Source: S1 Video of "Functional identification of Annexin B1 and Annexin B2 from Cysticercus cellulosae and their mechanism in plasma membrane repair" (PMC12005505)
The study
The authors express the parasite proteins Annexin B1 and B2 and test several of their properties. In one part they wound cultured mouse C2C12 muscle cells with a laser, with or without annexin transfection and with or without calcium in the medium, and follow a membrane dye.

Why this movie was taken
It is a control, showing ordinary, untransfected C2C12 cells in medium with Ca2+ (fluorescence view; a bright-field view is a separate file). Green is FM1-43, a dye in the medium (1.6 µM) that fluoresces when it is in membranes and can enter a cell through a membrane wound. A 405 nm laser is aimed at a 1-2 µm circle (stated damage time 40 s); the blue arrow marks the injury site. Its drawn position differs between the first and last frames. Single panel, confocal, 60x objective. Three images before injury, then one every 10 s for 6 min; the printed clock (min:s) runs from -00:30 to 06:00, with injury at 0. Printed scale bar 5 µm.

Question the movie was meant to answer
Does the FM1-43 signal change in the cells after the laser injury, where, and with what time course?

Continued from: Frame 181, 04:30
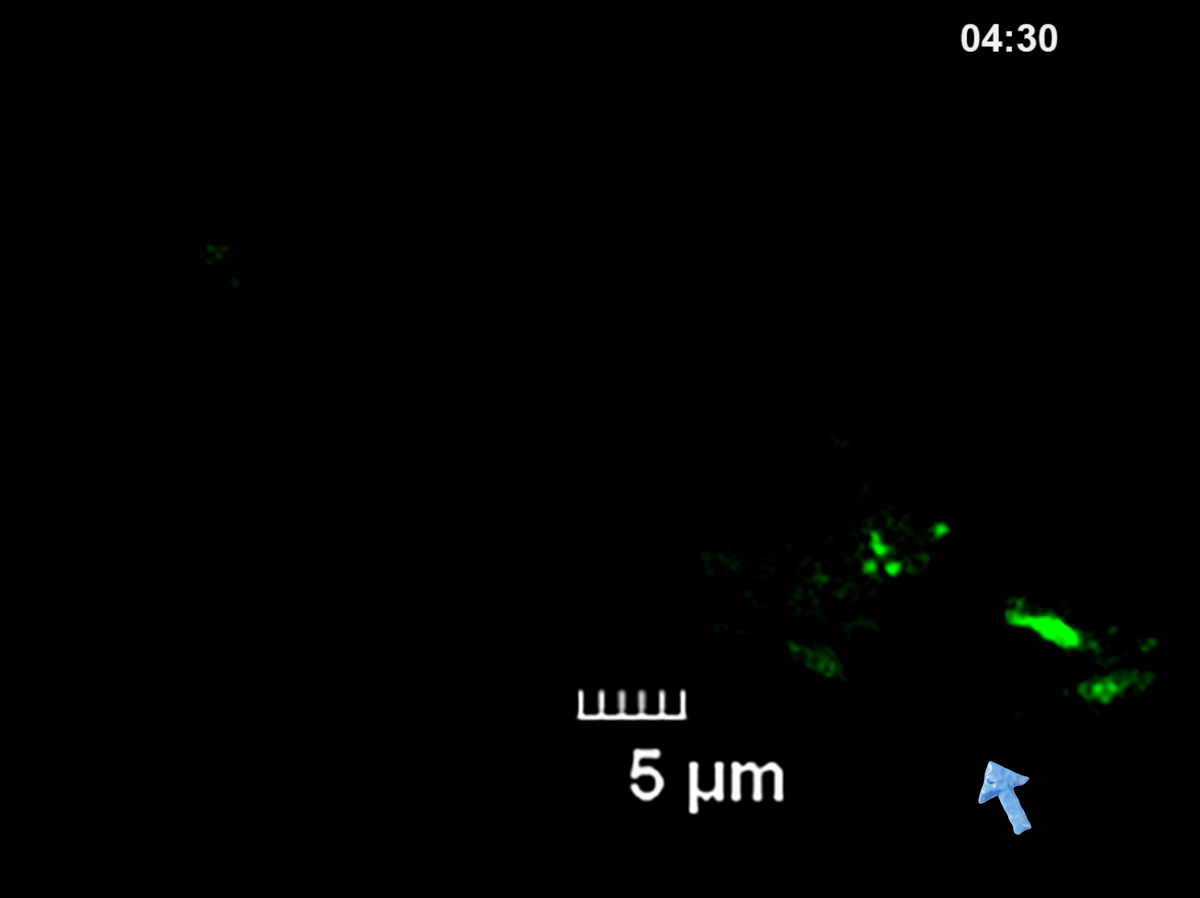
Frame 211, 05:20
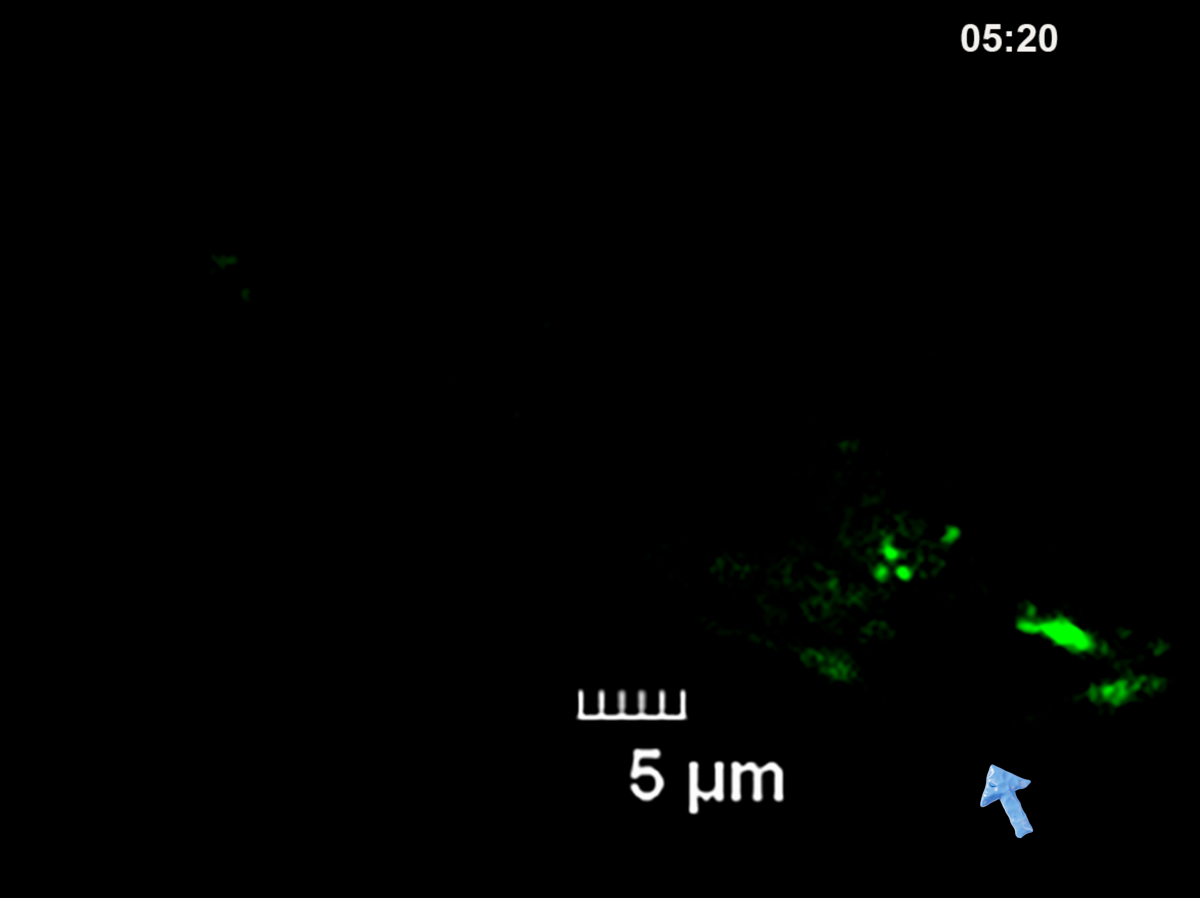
The injured end keeps gaining FM1-43, now mostly in the mesh, whose signal more than doubles between 04:30 and 05:20. The mesh between the trio and the dim patch becomes more distinct, and by 05:10-05:20 parts of it resolve into small loops under a micrometre across. A thin line of granules along the cell margin leading away from the dim patch sharpens from about 05:00, and the faint strand beyond the trio brightens into a small cluster. The loops could be vesicles or endosomes outlined by dye, or gaps in an ER network.

The dim patch gains about a quarter in total, and the trio a little more although its spots are clipped. The summed signal rises by about 16 percent, a rate no lower than in the preceding 50 s, so dye gain is not running down. Slow spread of dye already inside could move label between membranes, and would brighten dark membranes if dye had been bound out of the section. A small leak or endocytosis would add dye directly, and slight refocusing could also reveal these membranes. Closure is therefore not indicated here.

The far body stays faint, and the cell now drifts only about half a micrometre.

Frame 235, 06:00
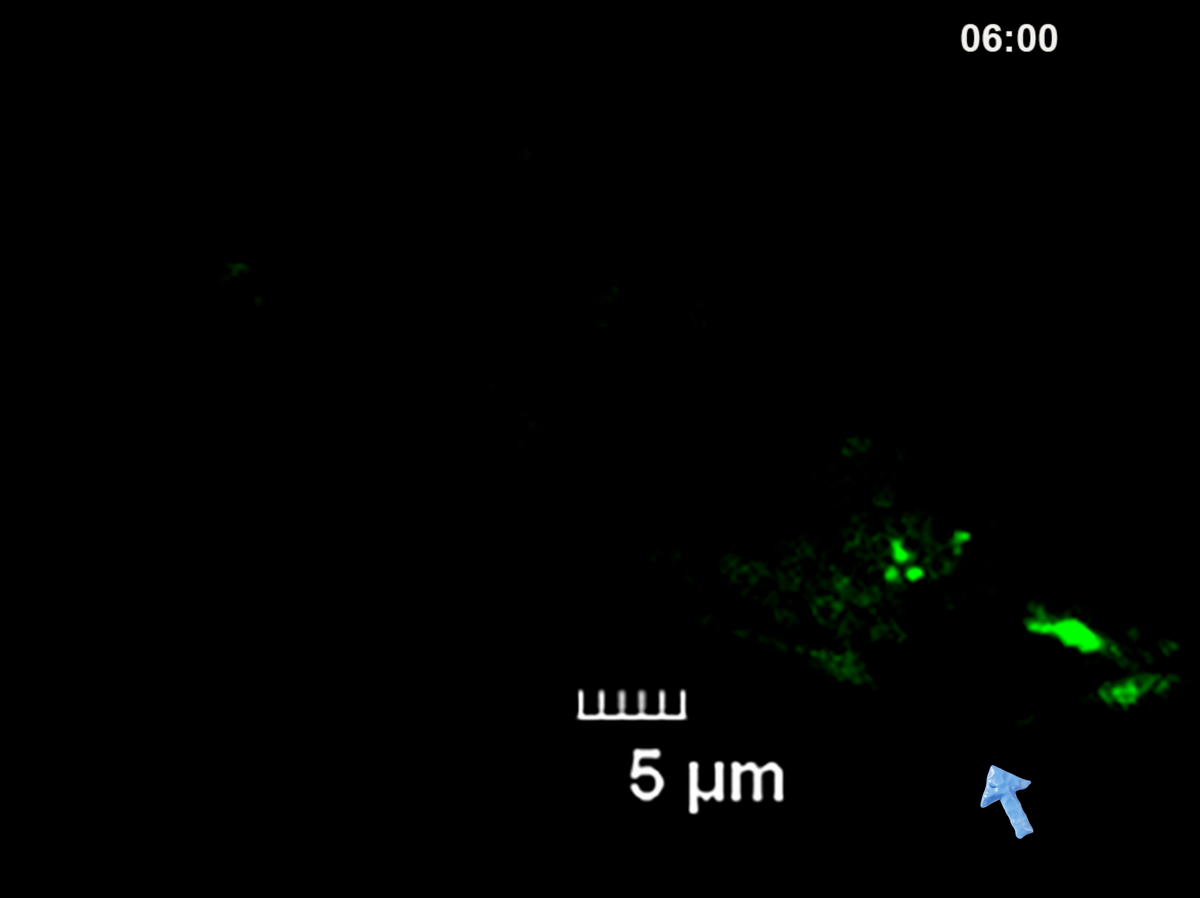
The injured end is still gaining FM1-43 when the recording stops, with no plateau. Between 05:20 and 06:00 the mesh gains about 70 percent, the trio and the spot beside it still grow although the trio is clipped, and the summed signal rises by about 13 percent, slightly faster than in the middle of the recording. The elongated patch is clipped and gains little, and the dim patch loses a little peak signal and looks more diffuse. The line of granules leading from it persists along the cell margin. By 06:00 one loop about a micrometre across is clearer, probably a dye-outlined endosome or an ER gap.

Over the whole movie, FM1-43 rises visibly from 00:30, fastest until about 02:00, then more slowly but without stopping, as label spreads from the membranes around the bulge into the granular cytoplasm toward the nucleus. In other work a plateau marks repair and an unabated rise marks failure (PMC7432481), so by that test this cell does not show completed closure. Partial closure that slowed entry, a persisting small leak, endocytosis or focus drift all remain possible. The far body of the same cell stays faint, so label has not visibly reached it, but that end has also drifted out of focus.

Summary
This untransfected C2C12 myoblast normally keeps Ca2+ and FM1-43 outside. In other work, Ca2+ entering through a wound recruits native annexins and vesicles to close it, while dye that enters lights up internal membranes until supply stops or binding equilibrates. All the signal belongs to one cell: the bright-field view puts the marked patches around a smooth bulge of its margin, the nucleus beyond that, and the faint distant cluster in a rounded body at the tip of its far process. Before injury the marked end already gains some dye. All its patches vanish by 00:00 while the granules stay in view, so the laser probably bleached them, with some refocusing.

From 00:30 the patches around the bulge brighten, fastest until about 02:00. The elongated one soon clips. A trio of spots forms across the bulge by 02:00 and keeps growing. From about 03:10 weak granules appear between bulge and nucleus, becoming a mesh by 04:30 with small loops by 05:20. The mesh is still brightening strongly at 06:00. Early entry at the injured end with continued slower gain and inward spread is the likeliest reading; resealing is never seen.

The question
Largely answered for where and when. FM1-43 signal rises after injury, from near 00:30, in membranes around the granule-free bulge at the injured end and then in the granular cytoplasm toward the nucleus. The far body of the same cell does not brighten. Summed signal regains its pre-injury level by about 01:00 and ends about seven times above it. The rise slows after about 02:00 but never levels off: it gains about 13 percent in the last 40 s, despite clipping in the elongated patch and trio.

The arrow does not fix the wound: it is drawn about 4.5 µm apart in the two views at the same time, was redrawn at 02:00, and its tip lies just outside the cell. The bright-field mark and a new dent in the margin put the damage next to the neighbouring patch.

The Ca2+-free movie shows a much stronger response, roughly thirty times its pre-injury signal and about five times the dyed area, reaching round the whole cell body. That fits Ca2+-supported limitation of entry here, but it is one cell each and display settings may differ. Focus drift may contribute, so neither entry through the wound nor its closure is proven.

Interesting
1. The patches that return lie at those dyed before injury, yet gain unequally: the elongated one ends about sixteen times above its last pre-injury signal even with clipping, the neighbouring one about four times, and the dim one across the bulge only about one and a half times, without regaining its peak. Dye may preferentially fill membranes near the wound, or membranes already taking up dye; the elongated patch was also the fastest to gain before injury. Positions: fairly sure; cause: unsure. Unclipped z-stacks with ER or endosome markers would test it.

2. The mesh emerges after the fast rise has slowed, and by the end supplies almost half of the new signal. It may be ER or vesicles reached by dye spreading inside, endosomes made during repair, or a small leak persisting. The late timing is clear; the identity is a guess. Washing out FM1-43 at 02:00 and co-imaging ER and Rab5 markers would separate these.

3. After injury the bright-field view shows clear blebs swelling from the margin opposite the wound, and they stay undyed here. The far body also comes 3-4 µm closer to the nucleus between 01:10 and 06:00, while nucleus and bulge drift together. The cell may be rounding up or its far process retracting after damage, although that end also goes out of focus, so tilt could add to it; moderately sure. Ca2+ imaging and z-stacks would test whether the response is cell-wide.

